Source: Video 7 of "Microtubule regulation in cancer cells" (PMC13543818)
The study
The author films growing microtubule ends in cultured cells and patient-derived samples, tracks them by computer, and asks how oncogenes and drugs relate to microtubule regulation.

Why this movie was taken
It belongs to a comparison of hTERT-immortalised human retinal pigment epithelial (RPE) cells with very low MYC and RPE-MYC cells engineered to overexpress MYC constitutively. The text cites this video for MYC-overexpressing cells in interphase. No drug is mentioned. The grey signal should be fluorescent EB1, which binds transiently to growing microtubule plus ends and appears there as moving comets; the exact tag is not stated for these cells. Green dots are overlaid; they are probably computer-detected comets, but no legend says so. Single panel, 121 frames; frame interval and scale are not given for this movie.

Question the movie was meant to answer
What do MYC-overexpressing cells look like in interphase, including their size, and how are their growing microtubule ends distributed and moving?

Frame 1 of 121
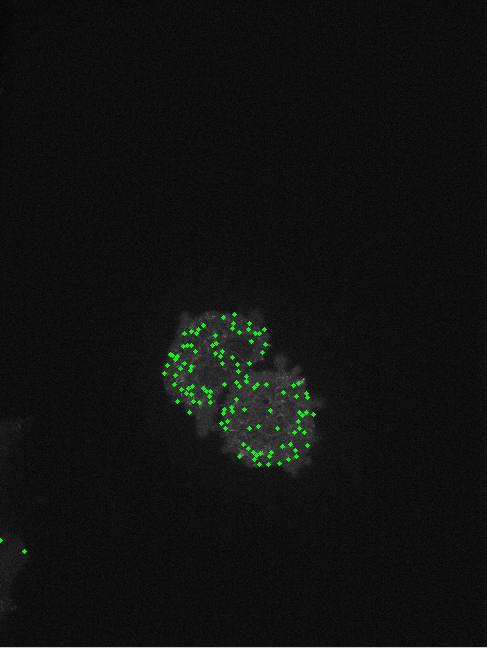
These are RPE cells forced to make MYC constantly, and the system under study is their interphase microtubule array. Tubulin adds to microtubule plus ends, and EB1 binds the freshly polymerised, GTP-like lattice there (in vitro evidence: PMC2761489), then falls off as that lattice matures. Each growing end therefore carries a short EB1 comet, while shrinking or paused ends largely lose it. MYC is a transcription factor that drives growth and biosynthesis, so any effect on microtubules is probably indirect. The movie asks where ends grow in these cells and how they move.

Two cells of nearly equal size lie pressed together, compact and with short, blunt protrusions around their edges, rather than flat and widely spread as parental RPE cells usually are. One protrusion, at the top of the lower cell, is already a rounded bleb. Diffuse EB1 fills the cytoplasm, with small brighter specks and streaks in it. The upper cell has two EB1-poor areas, probably a lobed nucleus or two nuclei; the lower cell shows no clear nuclear outline. Neither shows a spindle, consistent with interphase. The overlaid detections, probably comets, are scattered through both cells and are densest in a band a little inside the margin, not at the very edge, suggesting that many ends approach the cortex. The pair could be recent daughters, but that is a guess. Growth direction cannot be read from one frame, nor absolute size without a scale.

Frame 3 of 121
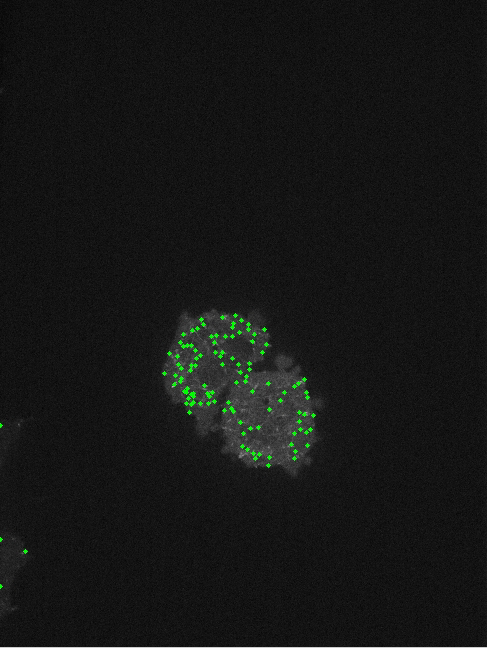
The microtubule array is being renewed end by end while the two cell bodies hold their shape. The one clear cortical change is in the lower cell, where the rounded bleb at its top, beside the partner, swells a little further; the other blunt protrusions barely move. Within the cytoplasm, EB1 streaks and detections change position, as expected if some ends start growing while others pause or shrink and lose EB1. Too few frames have passed to follow most individual ends or give a direction.

In the upper cell, detections still ring the two EB1-poor areas and largely avoid their interiors, which strengthens the reading of these as nuclei or nuclear lobes that exclude microtubules. They become denser in the cytoplasm near the blunt lower protrusion. The lower cell loses several along its bottom margin, so cortical growth there may fluctuate, although detection flicker could do the same.

Several marginal detections stay in place, so they may be stalled ends or false detections rather than growing ones. The brighter cytoplasm is not evidence of more EB1, because the background brightens too.

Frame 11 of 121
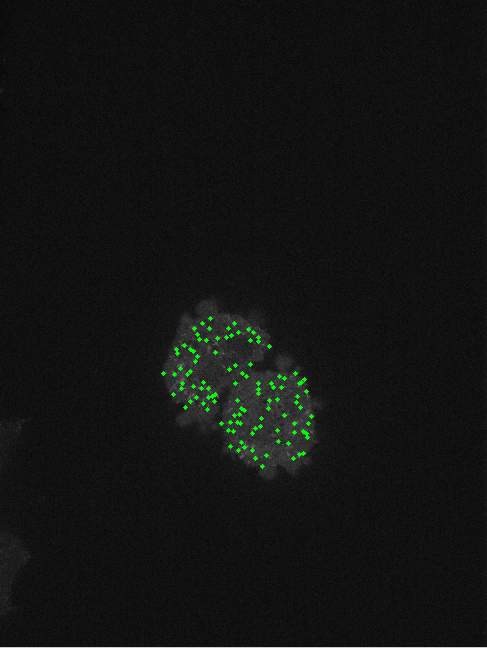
The cells are blebbing at several sites while their microtubules keep turning over. At the top of the upper cell, a small bump appears by frame 4, swells into a smooth, round bulge within about four frames and persists. A second bleb rounds up beside the upper cell's lower protrusion from about frame 8, while that protrusion's own tip shortens, and a bulge appears late at the bottom of the lower cell. Blebs usually form where cortical actomyosin contraction raises pressure and the membrane locally loses its cortex, letting cytosol flow in. Here they contain diffuse EB1 but essentially no detections, so soluble EB1 enters while growing ends mostly stop at the cell body, as expected if cytosol drives the bulge rather than microtubules.

Detections become more frequent inside the lower cell and sparser in the upper one, but the counts flicker, so nucleation or growth need not have changed. Blebbing would fit recent division, but also weak adhesion or stress; MYC's role cannot be judged here.

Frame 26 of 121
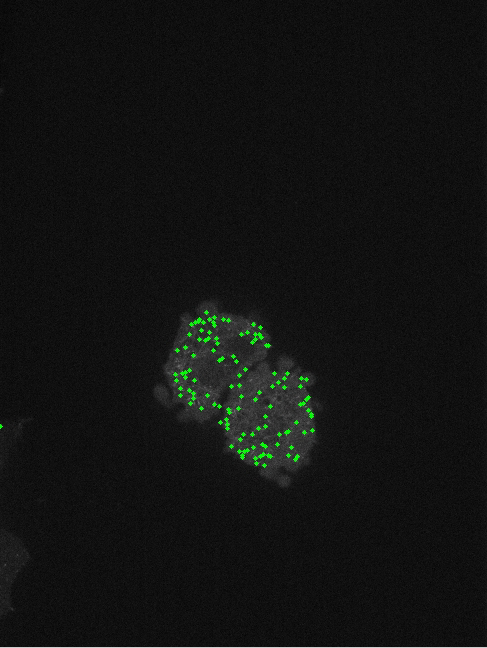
The cortex gives way at new sites in both cells while older blebs persist, so contractile pressure is probably still being released locally. On the upper cell's outer flank, a bulge absent for most of the interval emerges around frame 22 and rounds up within a few frames. In the lower cell, a small terminal bulge extends from the bottom bleb by about frame 15 and then stays; a bleb appears at its top near the partner around frames 16–20, and another begins on its shoulder by frame 26. Quick expansion followed by long persistence fits cytosol inflow and then gradual rebuilding of an actin cortex, though actin is not labelled. The new flank bleb carries diffuse EB1 but no detections.

Growing ends redistribute within the cell bodies. Detections crowd beside the upper cell's lower protrusion, then thin out there; by the end they gather near its top margin, reaching the base of the old top bleb. The lower cell's bottom region also becomes denser. These clusters probably reflect groups of ends reaching the cortex, but tracks are needed to show direction. Detections crossing the lower cell's middle suggest the focal plane passes above or below its nucleus.

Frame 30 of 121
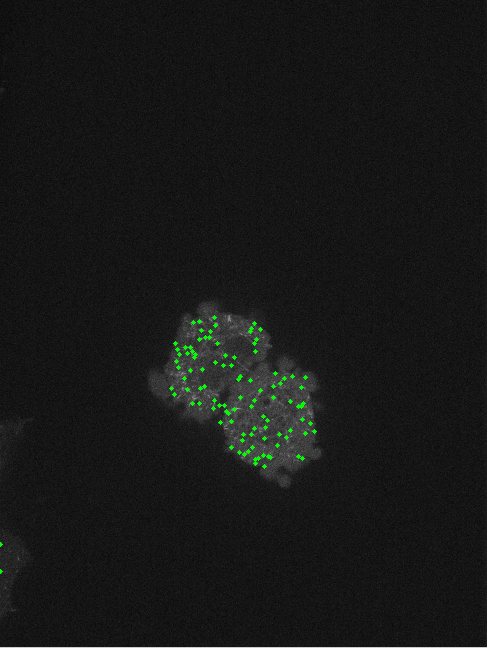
The blebbing intensifies in both cells, so their cortex is probably still contractile and weakly attached to the membrane in several places. The bleb on the upper cell's outer flank keeps filling and widens at its neck until it merges broadly with the cell body. The lower cell pushes out a new bulge low on its free side, which rounds up within about two frames, and a shoulder bleb near its top also swells. The older top and bottom blebs hold their size, suggesting that pressure is released site by site.

Growing ends reach the base of the flank bleb, but its interior remains diffuse EB1 without detections, which again favours cytosol inflow over microtubule pushing.

Detections thin along the upper cell's top margin, yet bright EB1 streaks without detections appear there and along the lower cell's free edge. The overlay therefore misses some probable comets, so the clusters I described earlier may partly reflect uneven detection rather than ends arriving in groups.

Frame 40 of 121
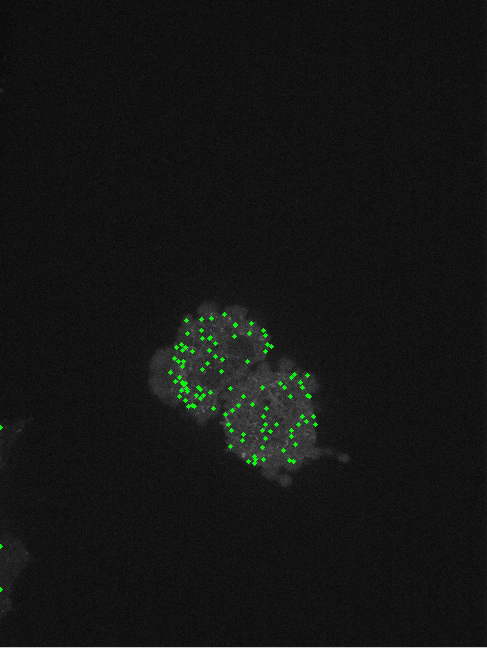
The lower cell turns one bleb into a long, thin process, while the upper cell keeps detaching membrane from its cortex. The bulge low on the lower cell's free side does not stay a rounded bleb, as I described it: it narrows and lengthens steadily, ending as a stalk with a swollen tip. Neither stalk nor tip carries detections or obvious comets, so ongoing microtubule growth probably isn't pushing it, although stable microtubules would be invisible to EB1. A membrane tube or actin-supported extension is possible.

On the upper cell, a second bleb rounds up beside the old top one, and the flank bleb spreads along the margin as a second lobe. Such spreading probably reflects membrane peeling from adjacent cortex. Detections line its base without entering, so the microtubule array keeps roughly its former boundary.

Blebbing with a beaded process raises the possibility of stress or early apoptosis, but comets persisting throughout both cell bodies show that microtubule growth continues.

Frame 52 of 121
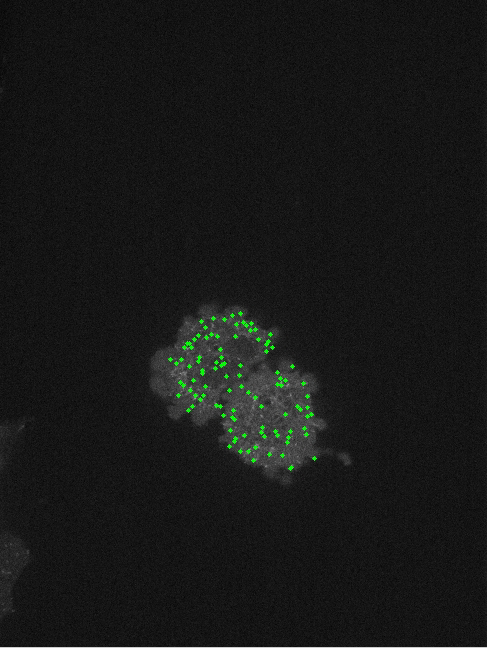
The cortex keeps yielding at fresh sites while older blebs stay out, so contractile pressure is probably being released in many small places, with retraction lagging behind. Around mid-interval a small bleb rounds up on the upper cell's lower flank and another on its side nearest the partner; the lower cell adds one midway along its free margin. The thin process neither grows much nor withdraws, though its tip changes from round to bent, suggesting a flexible tether.

Growing ends still respect the bleb necks, with a few reaching the bases of the upper blebs. One detection sits repeatedly at the root of the process, but none enters the stalk. In the upper cell, the crowd near the flank bleb thins and detections line the top margin. More also cross the cell's middle toward the partner, so the lower EB1-poor area may be overlain by microtubules, or may not be a nucleus as I suggested. The upper one still excludes them.

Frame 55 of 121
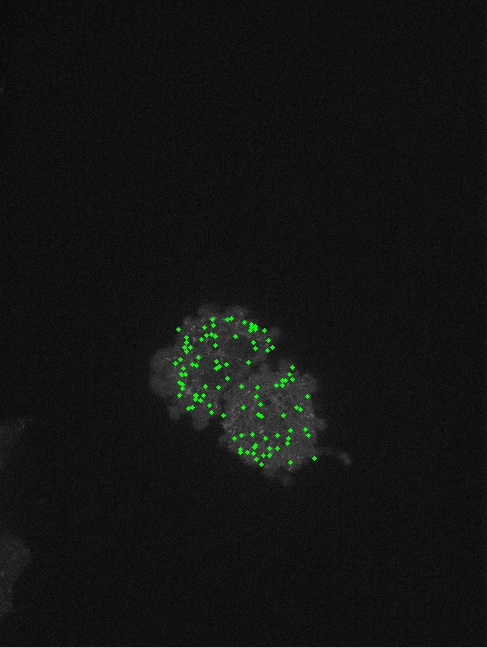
The cell outlines hold almost still here, apart from the upper cell's lower protrusion, which begins to bulge at frames 54–55, so cortical blebbing has quietened relative to the earlier bursts while microtubule ends keep being remodelled inside. The other blebs and the thin process nearly keep their size over these few frames, which suggests any retraction by a rebuilt cortex is slow.

Many detections shift little or not at all over these four frames, including one in the middle of the upper cell and the one at the root of the process. This persistence argues that they mark real EB1 structures rather than noise. The fixed ones may be paused ends or EB1 speckles, while those that shift slightly could be slowly growing ends or simply reflect a short frame interval.

Detections gather into an arc at the neck of the flank bleb and low in the lower cell, and thin along the lower cell's free side and where it faces its partner. EB1 specks and short streaks remain on that partner-facing side, so detection loss there need not mean growth stopped.

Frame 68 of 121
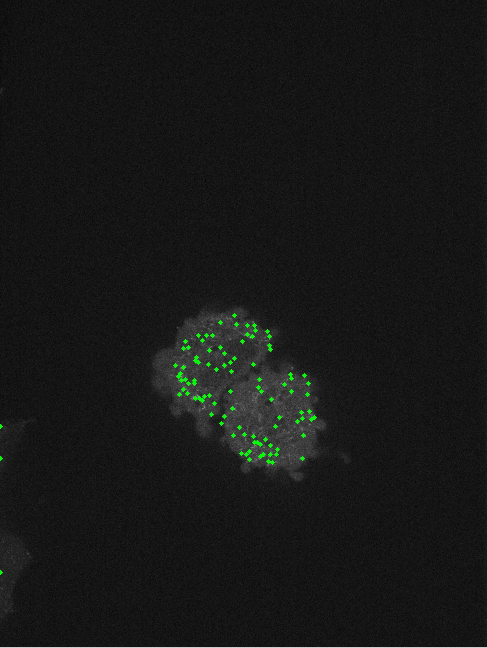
The cortex releases new blebs while slowly taking back old ones. The main event is in the upper cell, whose lower protrusion balloons over frames 55–59 into a long, round-ended bleb that then stays out. The lower cell pushes out two small blebs at its base, one around frames 62–63 and a more distinct one at frames 64–66 near the older terminal bulge, and a tiny bud appears on its free side at frame 68. Pressure is probably still being released site by site. Older blebs recede meanwhile: the upper cell's top bleb flattens, its flank bleb draws in, and the lower cell's terminal bulge fades. In blebs generally, a rebuilt actomyosin cortex pulls the membrane back.

The lower cell's thin process keeps its length but fades from about frame 62, stalk and tip together. It may be thinning or emptying of cytosol, though leaving the focal plane would look similar. The detection at its root is gone by frame 59, so that EB1 structure was not permanent.

Detections gather low in the lower cell late on, beside the new blebs but outside them. Microtubules evidently keep growing near this active cortex, without showing that they drive it.

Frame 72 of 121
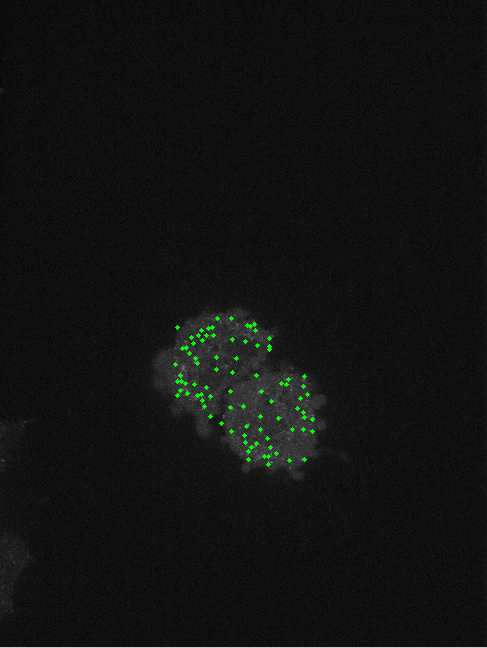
The lower cell's cortex yields at another place while microtubule ends keep turning over beneath it. On its free side, just above an older bleb, the tiny bud seen at frame 68 swells into a round bleb within about three frames and is full-sized by frame 71. It holds no detections, so cytosol under pressure again fits better than microtubule pushing. The upper cell's flank bleb continues to draw in, too slowly to stand out in so few frames.

In the lower cell, the basal crowd of detections persists through frame 71, then loosens; in the upper cell, detections thin centrally and form an arc along its outer shoulder. Ends growing outward and stalling near the cortex could produce this, but the whole image dims at frame 72 as detections drop, so lost sensitivity may explain much of the thinning. One detection on the extreme outer shoulder stays fixed from frame 70 on, and is more likely an immobile speck than a growing end.

The lower cell's process keeps fading in place, its tip still where it was, so it is not being reeled in. Partly visible cells at the field's edge look angular and unblebbed, so blebbing may not typify this population.

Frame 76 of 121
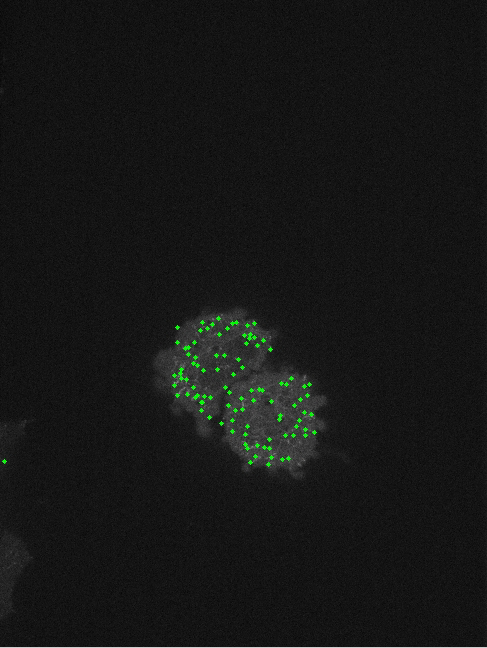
Microtubule growth keeps shifting within both cell bodies while no new bleb forms. The lower cell's recent free-side bleb holds its size, the upper cell's flank bleb recedes slightly, and the thin process grows fainter without shortening, so these redistributions occur with little change in shape.

In the lower cell, more detections appear along the side facing its partner from frame 74 and stay through frame 76, while the basal group thins again. In the upper cell, they gather just beneath the shoulder above the partner, beside the EB1-poor area that is probably nuclear, and at the flank bleb's neck. EB1 streaks were already visible at that neck before detections gathered there, so growth probably did not begin anew. The bleb interiors remain without detections, so the boundary to growing ends persists.

Frame 74 is also dim yet keeps many detections, which weakens my suggestion that dimming explains the earlier thinning. The outer-shoulder speck still does not move, supporting an immobile structure. An isolated detection in the edge cell comes and goes, too little to show growth there.

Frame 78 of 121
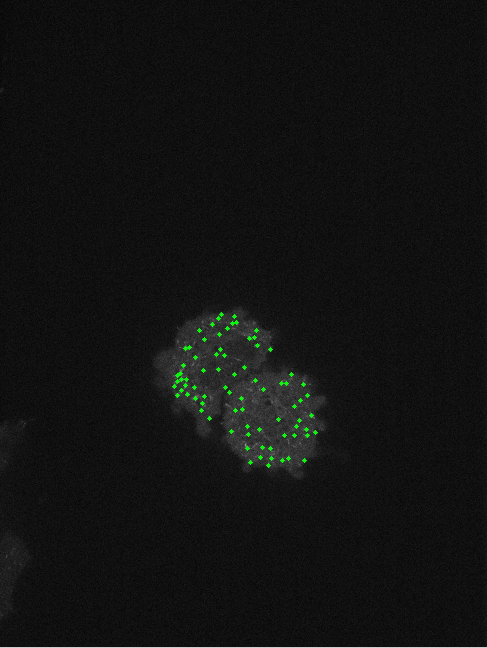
Microtubule ends keep turning over while the cortex remains quiet: neither cell gains or resorbs a bleb. In the upper cell, the group at the flank bleb's neck persists and packs more tightly, still without entering the bleb. This fits ends repeatedly reaching the same stretch of cortex, or stalling there, but the tracks needed to tell these apart are missing.

Detections thin at the shoulder above the partner and along the lower cell's partner-facing side, where bright EB1 streaks remain unmarked, as does one beside the upper EB1-poor area. The thinning is therefore partly missed comets in a dimmer image, not arrested growth. A new detection low on the lower cell's free side, near the root of the process, stays for two frames, but none enters the stalk.

The outer-shoulder detection disappears by frame 78, so the structure I called an immobile speck was not continuously detectable and may have been transient.

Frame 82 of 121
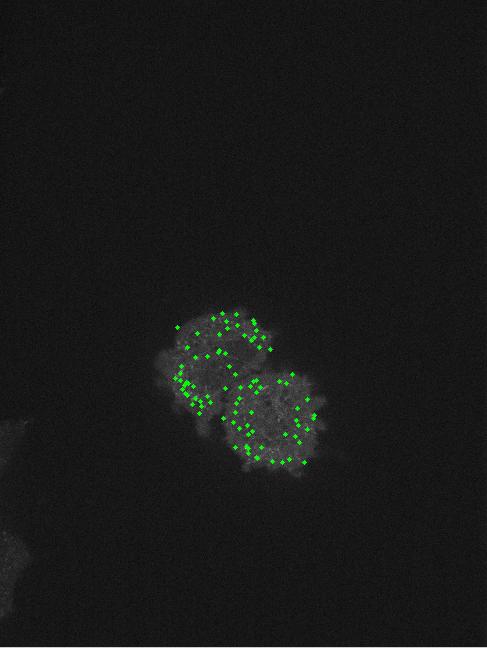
Microtubule ends keep turning over inside cells whose blebs are only slowly being taken back. No new bleb forms. The upper cell's flank bleb keeps receding, as expected of gradual retraction, and the lower cell's thin process has faded almost to background without visibly shortening, through thinning, loss of cytosol or a change of focus. In the upper cell, the crowd at the flank bleb's neck spreads into a band running toward the lower protrusion, while the protrusion and bleb interiors stay free of detections. This band skirts the lower EB1-poor area, which again favours a nucleus or nuclear lobe there, despite my earlier doubt.

In the lower cell, detections gather from frame 79 where it meets its partner and then line more of that side. This could reflect several ends growing along or toward the contact, but their direction is unresolved. One central detection holds its position through frame 81 and is lost at frame 82, as a paused end losing EB1 might be, although missed detection is possible.

A detection reappears on the upper cell's outer shoulder and stays fixed from frame 80, so my "transient" reading looks weaker than an immobile, intermittently detected speck.

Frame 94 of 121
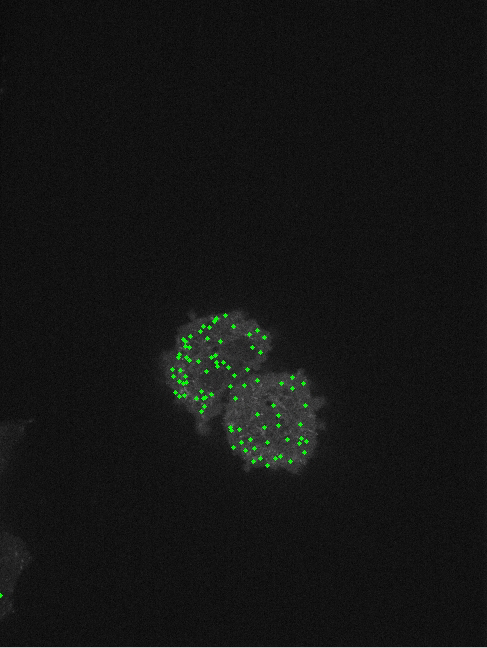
The cortex pulls membrane back at one site while releasing it at another. The upper cell's flank bleb draws in faster than before, narrowing the clear rim outside the detections. Around frame 87, a small new bleb emerges on its outer shoulder and persists. Actomyosin rebuilding under the old bleb, with pressure escaping through a weaker patch, could explain both, though neither actin nor myosin is labelled. The lower cell's thin process is no longer detectable by about frame 88; it faded where it stood, so withdrawal was not seen.

Growing ends shift toward this flank. Detections spread from the band near the lower protrusion into an arc along the flank and shoulder, and others gather between the two EB1-poor areas. Their outermost positions now approach the receding bleb edge, so the bleb base may be rejoining the microtubule-filled cytoplasm. One detection holds its place in the lower protrusion over frames 91–93, so its exclusion is not absolute.

In the lower cell, the partner-facing detections drop out after frame 88 while EB1 texture remains, so growth there need not have stopped. The shoulder speck stays fixed through frame 87, then is lost again.

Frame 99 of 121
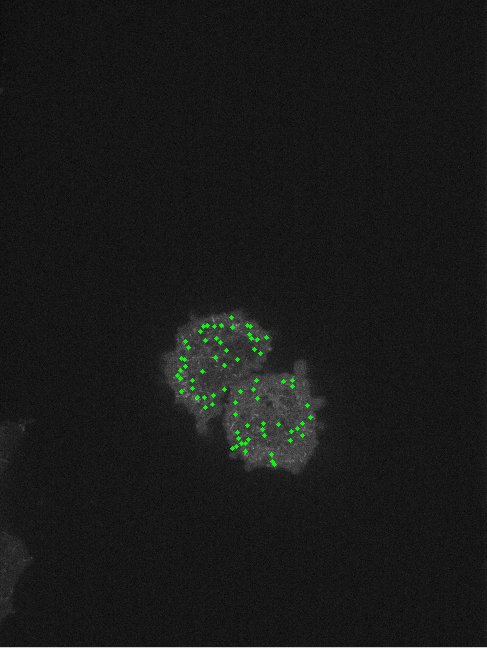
The lower cell's cortex yields near its top, on the side away from the main contact. A small bump there enlarges from about frame 95 into a round-ended bleb that is nearly full by frame 97 and still out at frame 99. It fills with diffuse EB1 but takes in no detections, so cytosol under contractile pressure remains the likeliest driver. The upper cell's flank bleb goes on receding, a little more slowly than before.

Growing ends keep redistributing inside. In the upper cell, detections briefly reach the neck of the lower protrusion at frame 95, then become denser beneath the top margin around frames 97–98, while the flank arc loosens. Unmarked EB1 streaks near the flank at frame 97 show that growth there has not simply stopped.

In the lower cell, detections cluster low on the partner-facing side and become sparse in its upper middle. Small EB1-poor patches stand out there, possibly vesicles or part of a nucleus entering focus, but EB1 texture around them persists, so growth has not clearly ceased.

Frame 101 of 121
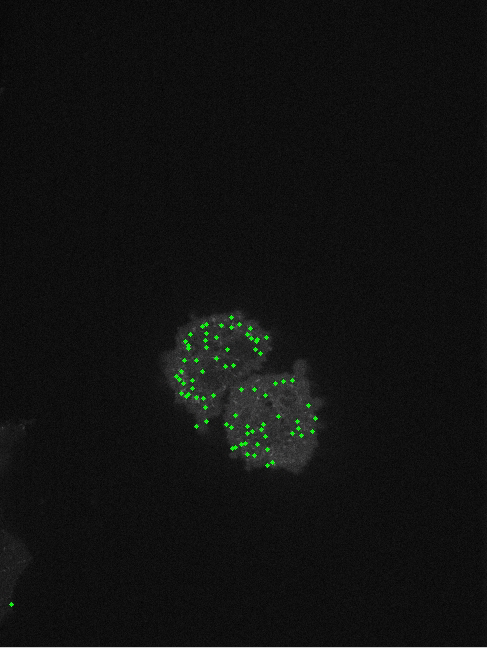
EB1 structures now appear inside the upper cell's lower protrusion, while cortical shape changes little. One detection appears at the protrusion's side at frame 100 and holds its position at frame 101, when a second joins it nearer the middle. With the one seen there at frames 91–93, this weakens my picture of a microtubule-free protrusion: some ends may enter once its cortex has settled, although the fixed one could be a paused end or a speck on the margin.

The younger bleb at the lower cell's top behaves differently. It keeps its size, and a short row of detections stays near its base without entering, so the boundary to growing ends holds there. Two more detections appear on the partner-facing margin at frame 101, too briefly to give a direction.

Many other detections barely shift, consistent with slow or paused ends, or a short frame interval. Detections remain numerous despite dimming, so widespread growth arrest is unlikely.

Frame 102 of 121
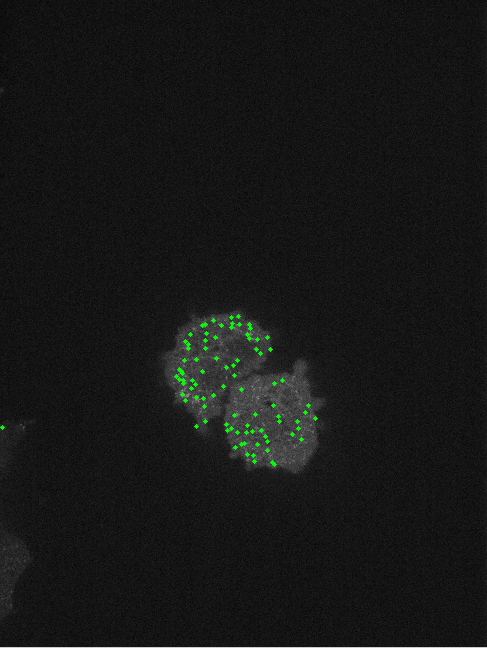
Microtubule ends keep growing within cell bodies that do not visibly change shape in this single step; the lower cell's young top bleb and the older blebs neither fill nor retract, and its thin process is no longer visible. Both detections in the upper cell's lower protrusion stay almost exactly in place. Their persistence supports real EB1 structures there, but their lack of advance fits paused ends or fixed specks better than ends actively growing into it.

The upper cell gains detections along its top margin, at the flank bleb's neck and toward its partner. The image also brightens, so improved detection may explain the gain rather than new growth. The lower cell loses the detection closest to the young bleb's base, leaving that bleb still without marked ends. EB1 specks and streaks fill its unmarked basal region on the free side, so the sparse overlay there probably underestimates growing ends.

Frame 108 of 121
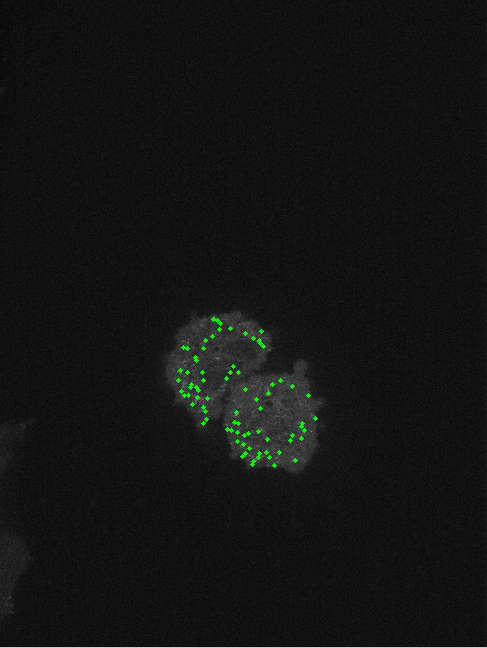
Growing ends concentrate in the thin cytoplasm around the upper cell's probable nucleus and along the lower cell's base, while no new bleb forms and the upper cell's flank bleb is almost completely taken back. The upper EB1-poor area remains almost free of detections, and by frames 107–108 a short row follows the narrow shoulder between it and the cell margin. A nucleus acting as an obstacle would confine microtubules to that corridor, although a row could equally be several ends or one bundle.

At the neck of the upper cell's lower protrusion, a detection stays through frame 108 and finally lines up with the flank band, suggesting that microtubules repeatedly reach, or rest at, this entrance. The outer detection I called fixed is lost after frame 102, so it was not a lasting structure there.

In the lower cell, the basal group on the partner-facing side becomes denser from about frame 106 although the image dims, so brighter imaging cannot explain that gain. Other detections persist on the free side, near where the now invisible process was rooted, but the young top bleb takes none in.

